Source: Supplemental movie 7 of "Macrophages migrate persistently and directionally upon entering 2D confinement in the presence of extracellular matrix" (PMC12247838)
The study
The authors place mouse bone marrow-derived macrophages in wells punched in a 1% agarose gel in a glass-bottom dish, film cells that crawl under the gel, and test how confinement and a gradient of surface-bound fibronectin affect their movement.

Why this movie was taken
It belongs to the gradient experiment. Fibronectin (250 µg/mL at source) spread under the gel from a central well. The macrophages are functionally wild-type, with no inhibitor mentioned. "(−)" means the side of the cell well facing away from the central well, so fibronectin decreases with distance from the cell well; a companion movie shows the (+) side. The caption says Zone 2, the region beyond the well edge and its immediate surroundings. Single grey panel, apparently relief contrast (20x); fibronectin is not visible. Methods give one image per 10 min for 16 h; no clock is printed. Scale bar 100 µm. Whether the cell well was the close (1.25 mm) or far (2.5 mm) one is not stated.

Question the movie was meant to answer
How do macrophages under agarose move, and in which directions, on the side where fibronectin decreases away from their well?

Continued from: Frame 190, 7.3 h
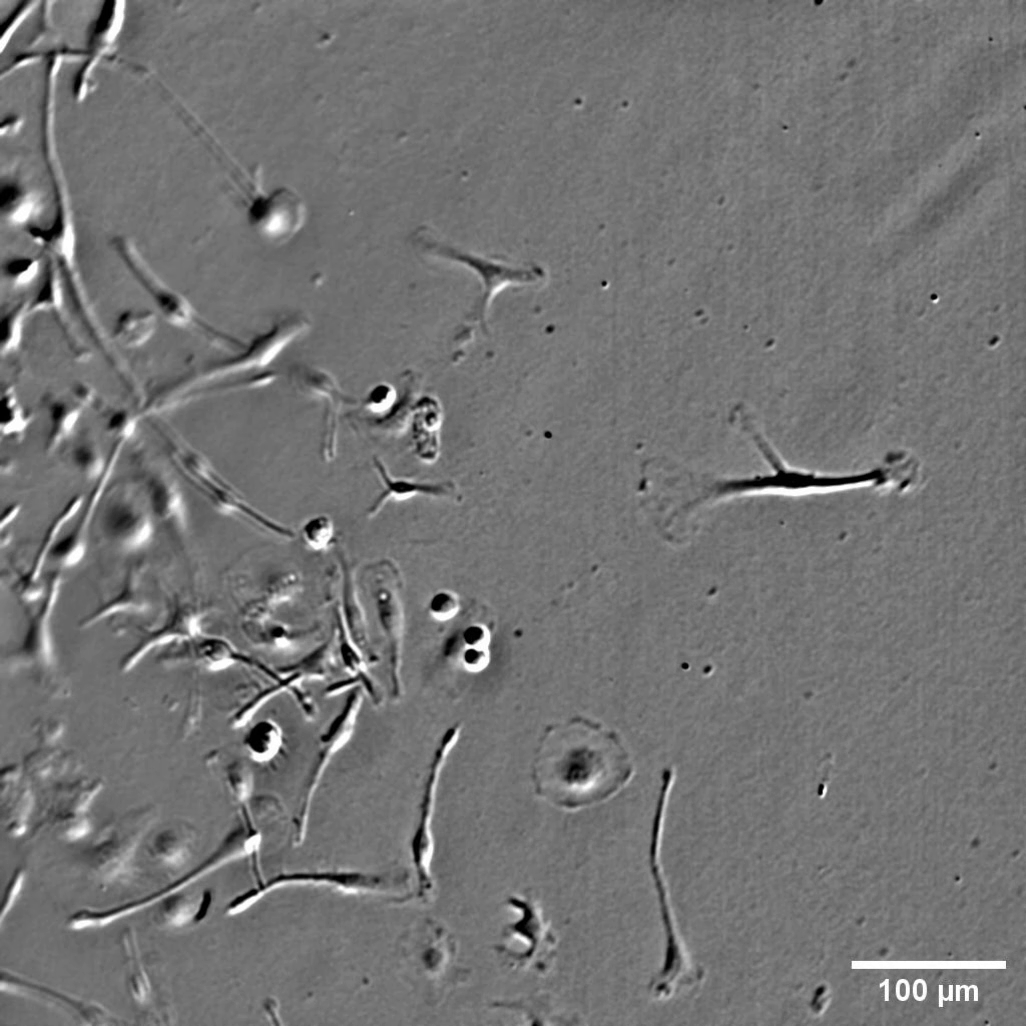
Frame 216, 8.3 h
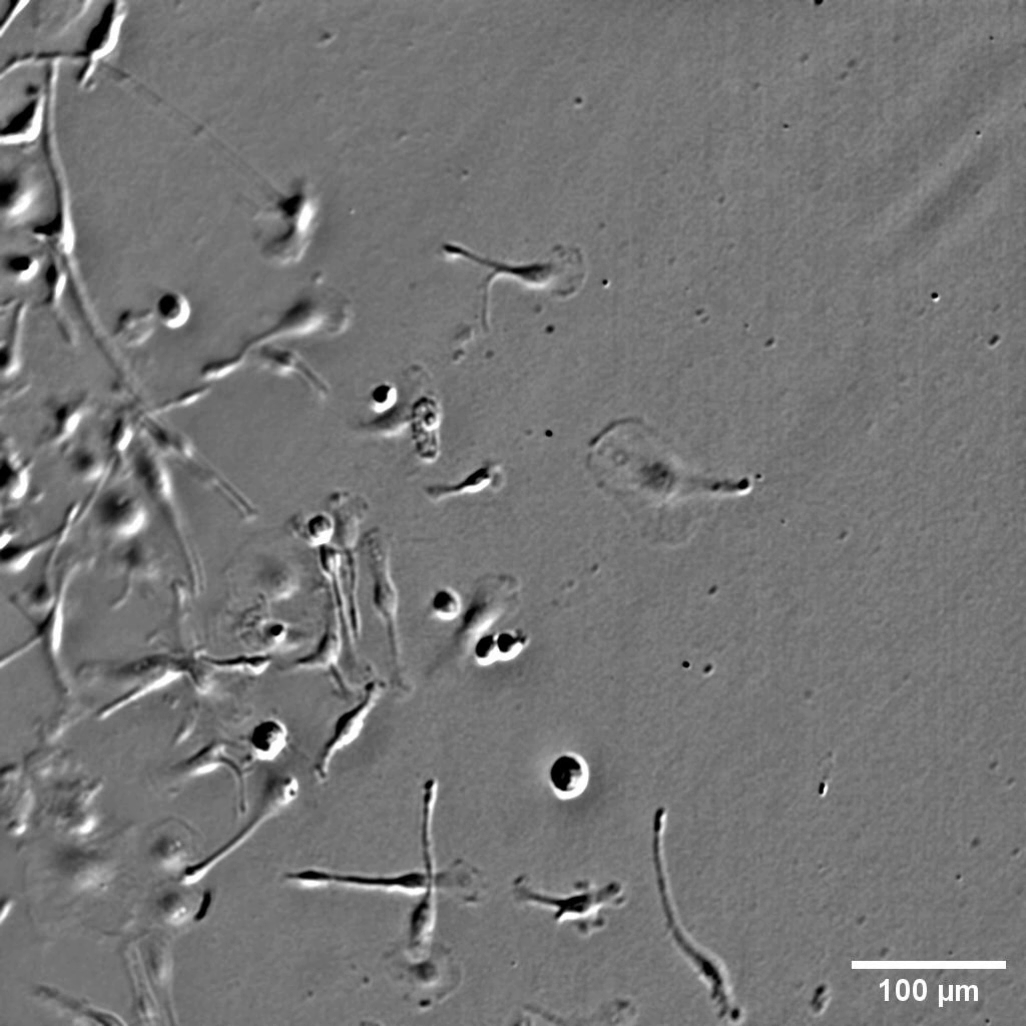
The leading macrophage's tug-of-war ends in favour of the crowd-facing front. Its side arm withdraws by 7.8 h, and its outer end, a ruffled tip at 7.3 h, becomes a tail that retracts about 100 µm. The opposite fan holds and broadens, carrying the body about 80 µm back, up the presumed gradient. Adhesions at the outer end probably yielded to myosin II pulling. Sparser fibronectin could favour that outcome, but one cell cannot distinguish it from chance.

Others still head outward: the upper three-armed scout opens an outward fan and moves about 30 µm, while the smaller one merges its arms into a single tail and travels about 50 µm. A horizontal spindle also moves its body about 55 µm, pushing a new fan across a neighbour without stopping, so contact does not always halt movement, weakening the contact-inhibition idea.

The central disc-shaped scout abruptly rounds between 7.8 and 8.0 h, and a crowd spindle does so by 7.8 h. Both are probably entering mitosis, but neither has divided. The earlier daughters remain round.

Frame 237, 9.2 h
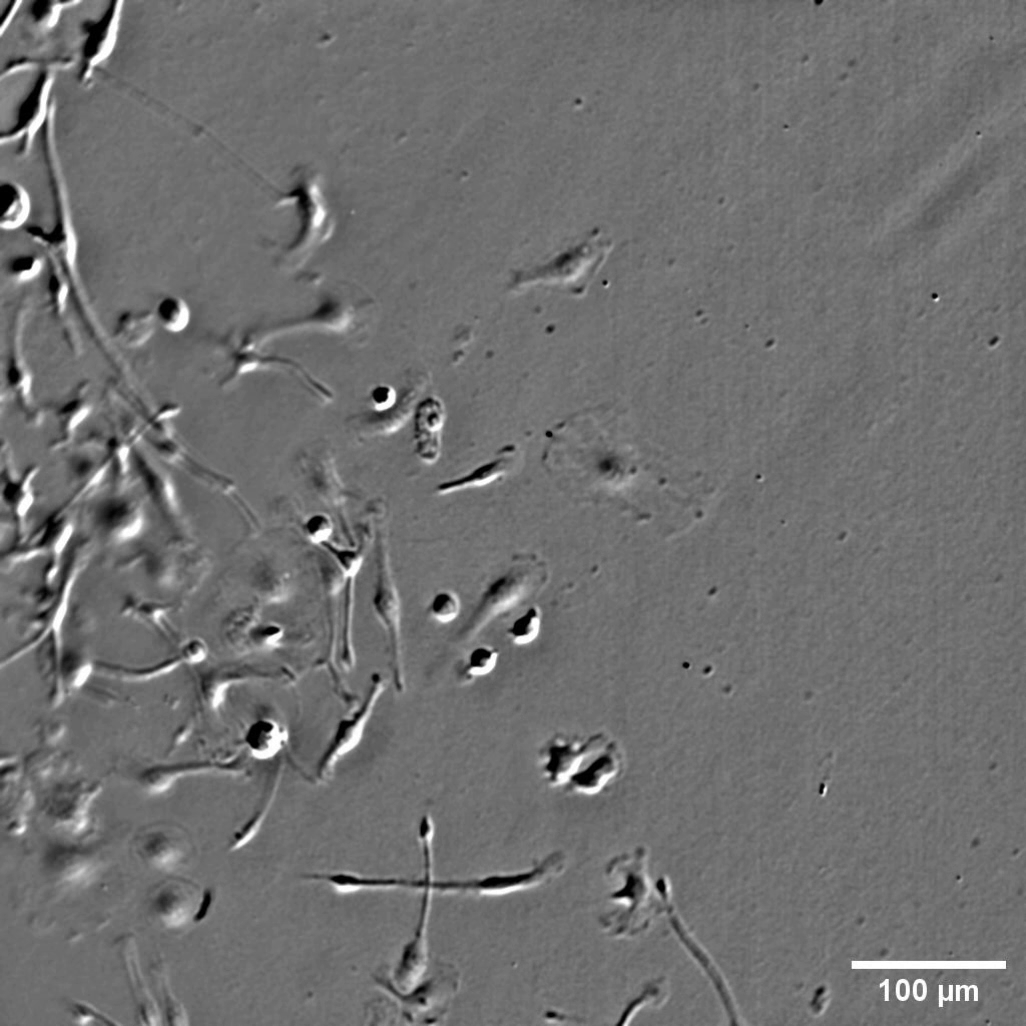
Proliferation now adds cells beyond the crowd. The rounded, formerly disc-shaped scout cleaves by 8.6 h, confirming mitosis. Its daughters become ruffled and irregular by 8.9–9.2 h, probably as actin protrusion and integrin adhesion resume. The earlier daughter pair instead stays round after more than two hours, though its cells move apart. The rounded crowd cell remains undivided.

The leading macrophage loses most of its outward tail by 8.6 h, shifts another 30 µm toward the crowd, then flattens into a broad sheet. Releasing the rear therefore did not sustain fast travel; spreading probably exceeds directed traction.

Outward movement continues elsewhere. The upper scout withdraws its side arm by 8.8 h and draws in its tail, advancing about 25 µm. The horizontal spindle moves its body about 55 µm, and the multi-armed cell about 30 µm before opening lobes beside the long spindle's retracting tail. Within the crowd, a process withdraws inward about 50 µm by 8.8 h. Dispersal down the presumed gradient persists, without uniform direction.

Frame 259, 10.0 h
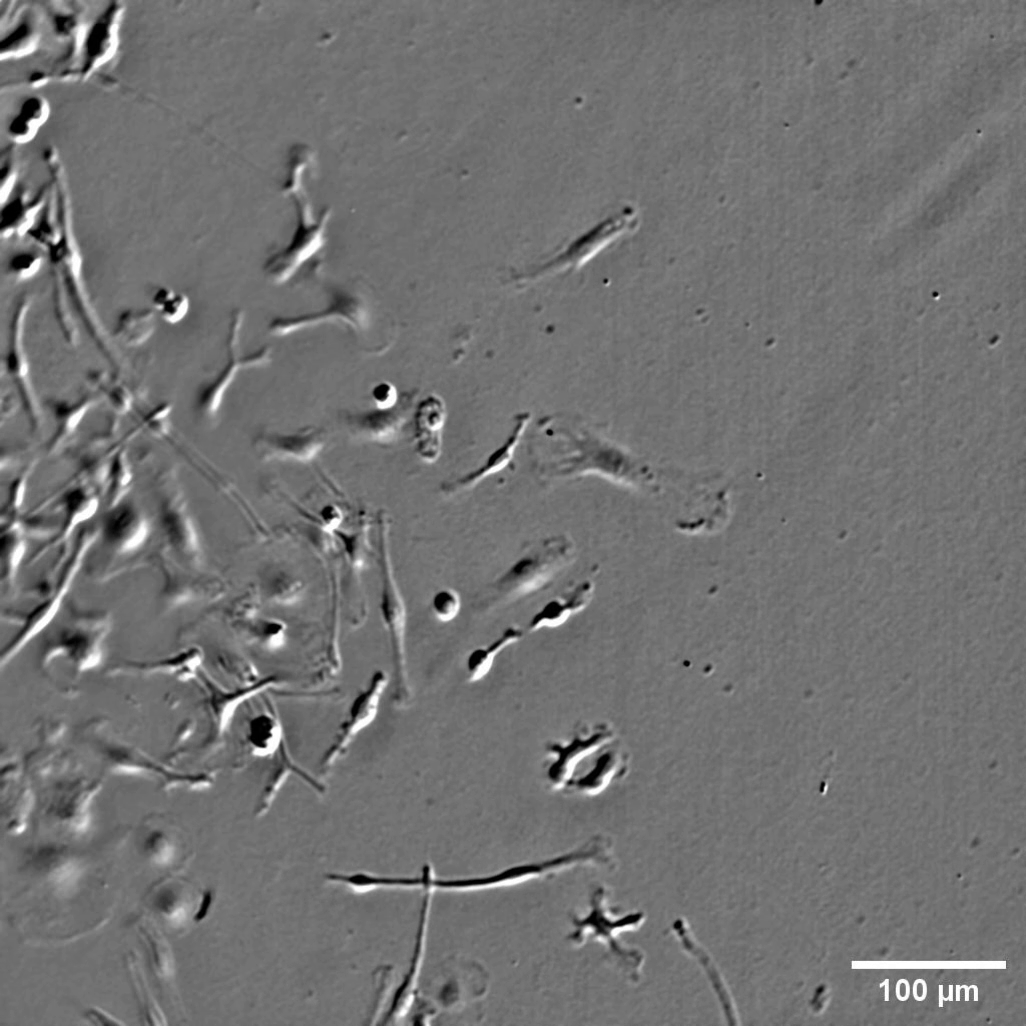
Newly divided macrophages now begin to recover migratory shape, but on different schedules. The pair that cleaved by 7.0 h starts elongating at 9.3 h and becomes two knobbly spindles by 10.0 h, their facing tips nearly touching. Integrin adhesion and polarised actin growth have probably resumed. The disc-shaped scout's daughters draw apart centrally but remain compact and ruffled, so their ruffling has not yet led to spreading. The crowd cell that rounded by 7.8 h finally becomes a doublet at 9.8 h, about two hours after rounding, and is briefly lobed at 10.0 h; a second crowd cell, round since 9.5 h, is a doublet by 10.0 h. The round cell at the crowd's edge, undivided since 5.5 h, does not follow.

The leading macrophage repolarises again: its sheet narrows while a ruffled front grows outward, though its body barely advances. Its crowd-facing polarity was therefore temporary too, weakening the case for a fixed limit set by sparse fibronectin.

The upper scout advances about 20–25 µm as its fan narrows, and the horizontal spindle extends about 30 µm. Against this, a three-armed cell moves about 35 µm inward, and the multi-armed cell trades its lobes for thin arms.

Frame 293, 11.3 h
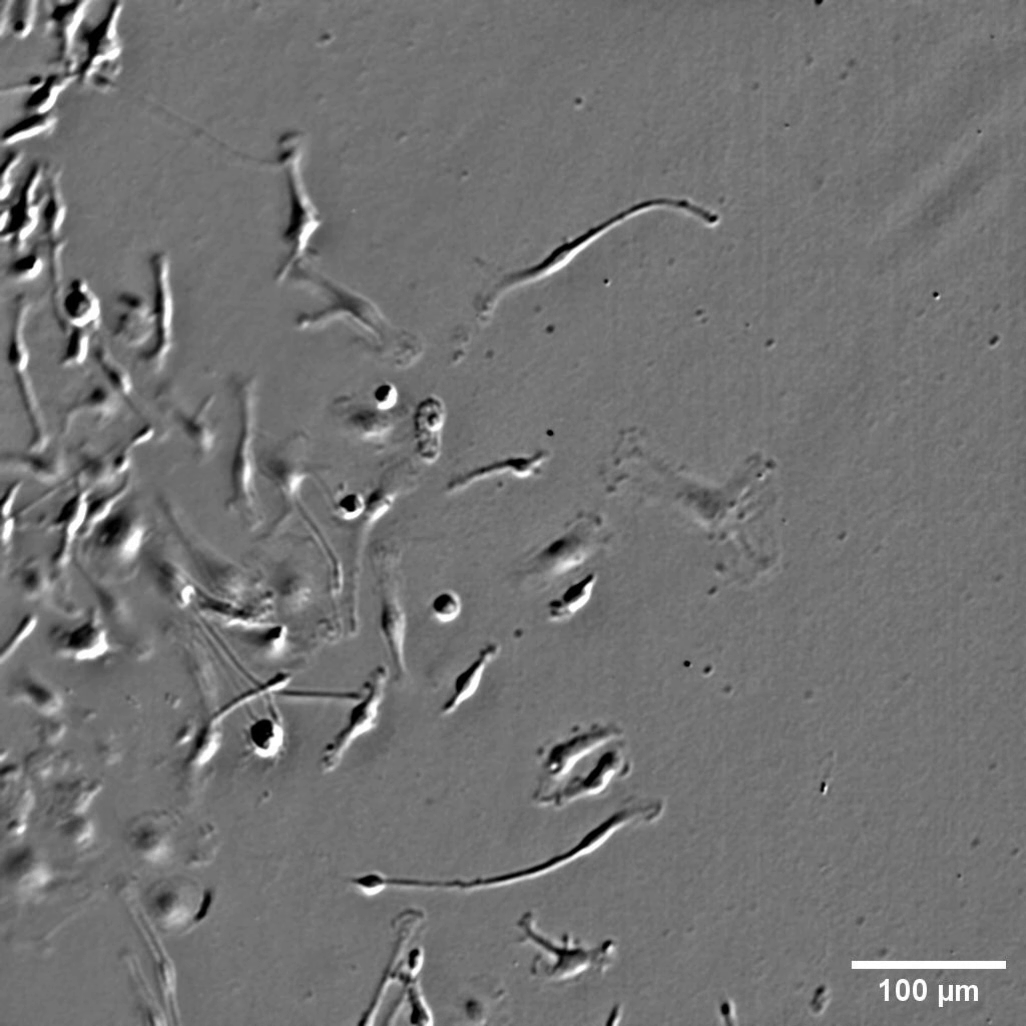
The leading macrophage turns its new outward front into real travel, then loses polarity again. Its crowd-facing sheet narrows into a tail, which stays anchored until about 10.7 h and then draws in as the outward fan broadens. The body covers roughly 60–65 µm outward but ends about 50 µm short of where it stood at 7.3 h, so it has recovered lost ground without testing the gel beyond. By 11.3 h it is three-lobed, so Rac-driven fronts are probably competing again. A soft limit from sparse fibronectin and chance repolarisation both remain possible.

The upper scout stretches to about 180 µm at both ends without body advance, while the horizontal spindle moves its body about 55 µm outward from a nearly fixed rear bulb. Inward motion continues: a cell near the crowd shifts about 30 µm, and a long process retracts about 80–100 µm, fastest after 10.9 h.

The earlier daughters separate from about 55 to 85 µm; the disc-shaped scout's daughters elongate side by side. A crowd-edge doublet gives way to a spindle, supporting recent division, and another cell rounds nearby at 11.3 h.

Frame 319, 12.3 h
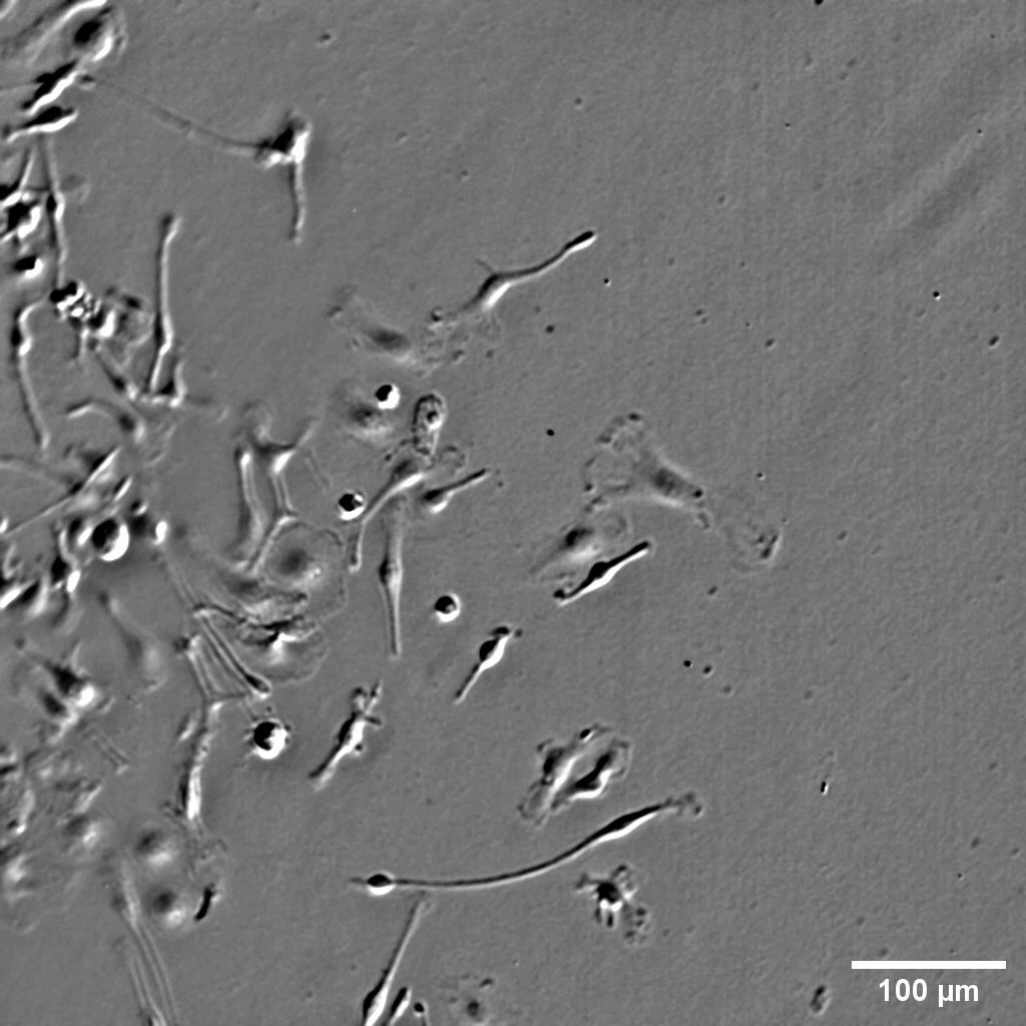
Three macrophages beyond the crowd turn back this hour, including the leading one. Its lobes merge by 12.2 h into one broad crowd-facing fan, leaving a thin outward tail, and its body shifts about 30 µm inward. The upper scout's two-ended stretch resolves the same way: its outer tip retracts about 80 µm, fastest at 11.7–11.8 h, while its body moves about 45 µm toward the crowd. Outer adhesions have probably yielded to myosin II pulling. A short spindle also slides inward about 55 µm.

These returns fit weaker grip at low fibronectin, but neighbour attraction or coincidence could explain them. The horizontal spindle still extends about 25 µm outward, its rear bulb nearly fixed, and a multi-armed cell moves obliquely outward as its arms shorten.

The earlier daughters lengthen further, and one moves about 25 µm outward. The crowd cell rounded at 11.3 h becomes a doublet by 12.0 h, then a blebbed cluster; division is likely, but apoptosis is not excluded.

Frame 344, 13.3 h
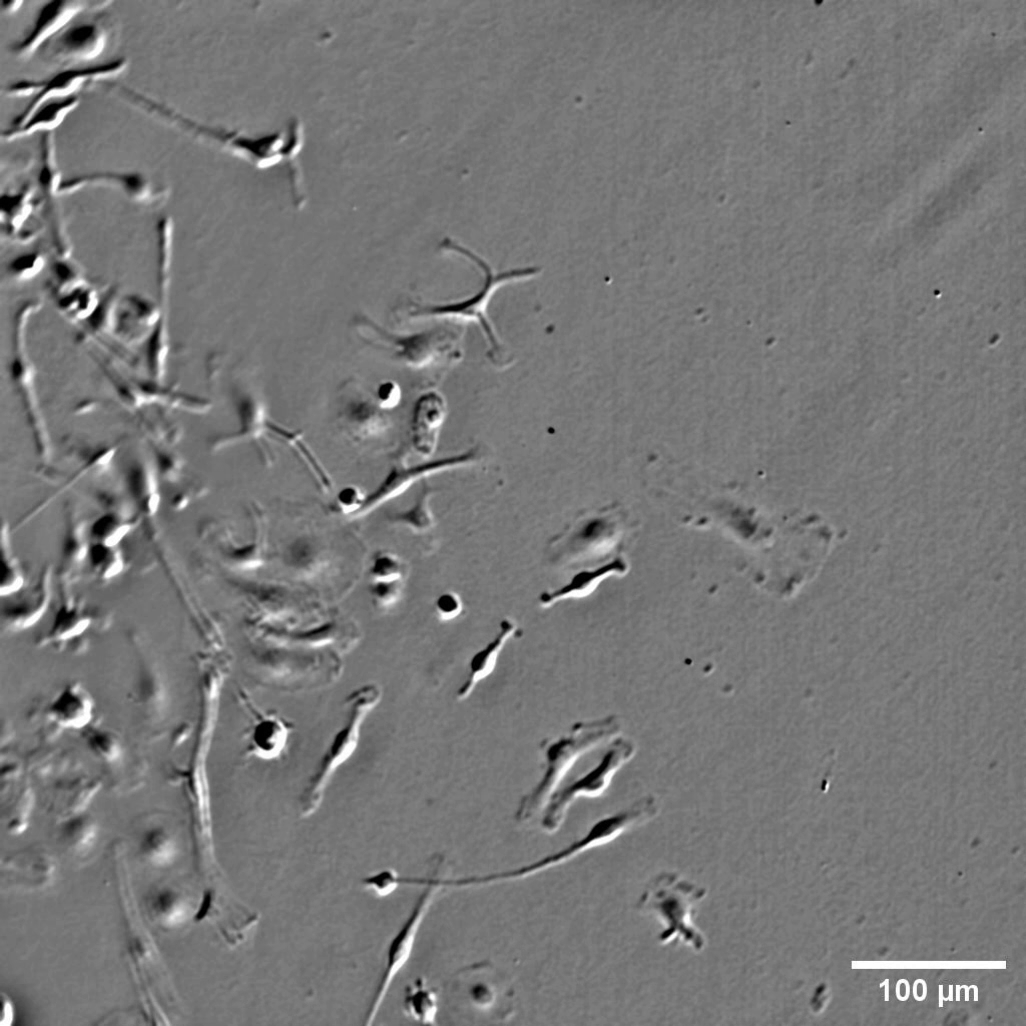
A macrophage beyond the crowd divides this hour, and the leading one reverses direction again. A long spindle draws in its ends between 12.5 and 12.7 h, is round by 12.8 h, and by 13.0–13.2 h has become two separating cells. Adhesion loss and cortical stiffening probably drive the rounding. A large round crowd cell also becomes a doublet by 12.8 h, while the rounded cell with fine retraction fibres at the crowd's edge stays undivided.

The leading macrophage's crowd-facing fan collapses into a tail by 12.7–12.8 h as its outer tip opens into a new lamella. Its body moves about 55 µm outward, then flattens. The return at 12.3 h was therefore temporary. The cell passes its 11.3 h position but stays short of its 7.3 h one, so a soft limit farther out is not excluded.

The upper scout becomes four-armed as its outer tip retracts about 40 µm, and the horizontal spindle's tip withdraws about 30 µm. A small multi-armed cell instead moves about 40 µm outward, so directions remain mixed.

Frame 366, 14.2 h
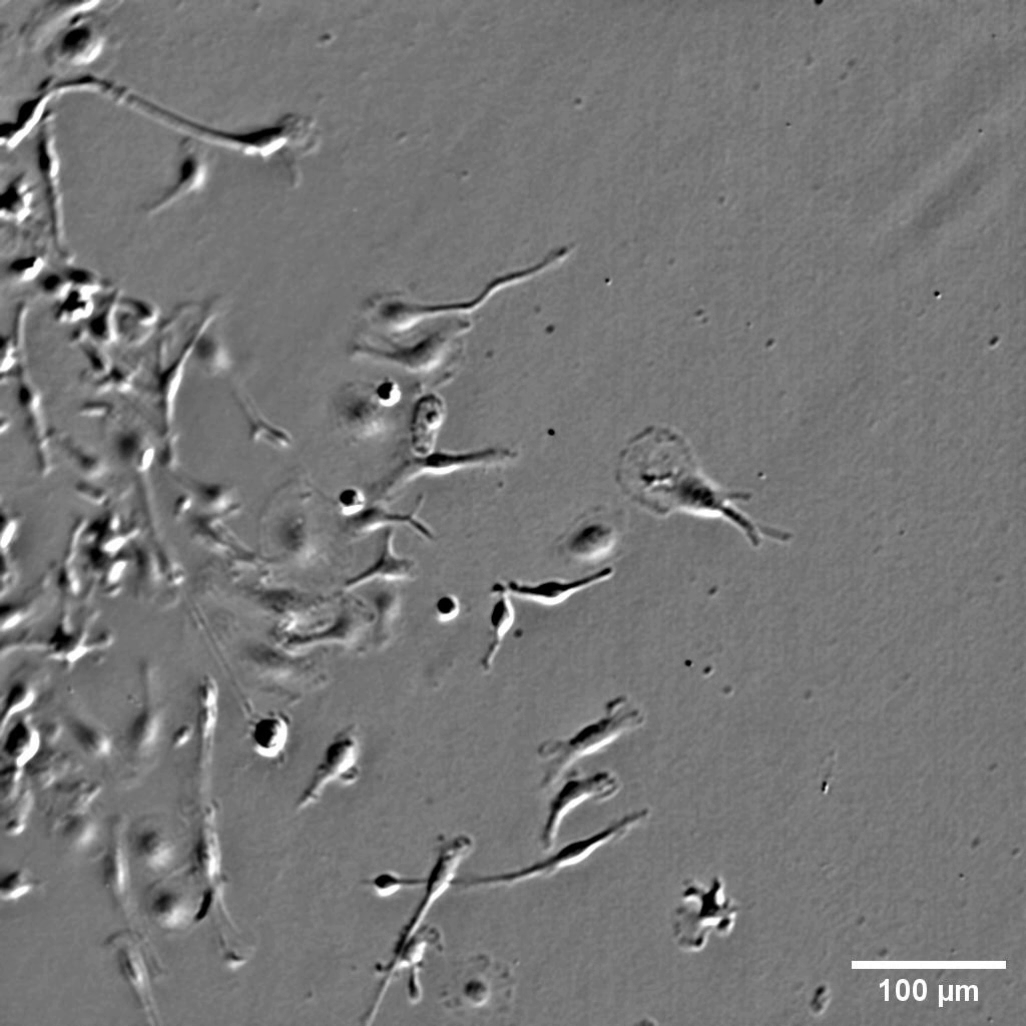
Polarity keeps flipping, and the leading macrophage turns back again. Its outward fan narrows into short forked arms by 13.9 h, after the body has gained about 15–20 µm. The crowd-facing end then opens into a round lamella, and the body moves about 50 µm inward, mostly after 14.0 h. Rac/Arp2/3 activity has probably switched ends while myosin II hauled the cell over. The upper scout resolves its four arms into one long outward process, yet its body slides about 45–50 µm inward, so protrusion and body movement are uncoupled.

Others still travel: a small tailed cell near the top goes about 35 µm outward, and a lower spindle's body slides about 50 µm, mostly along the crowd's edge. A crowd process retracts inward by about the same distance, leaving thin strands.

A round doublet respreads into flat or armed cells starting by 13.6 h, within about 40 min of cleaving. This resembles the first edge pair, which respread within an hour, and is much faster than the two pairs born beyond the crowd, so adhesion recovery after division varies. The first of those outlying pairs now touches tips, and the second slides apart. The round fibre-bearing cell remains undivided.

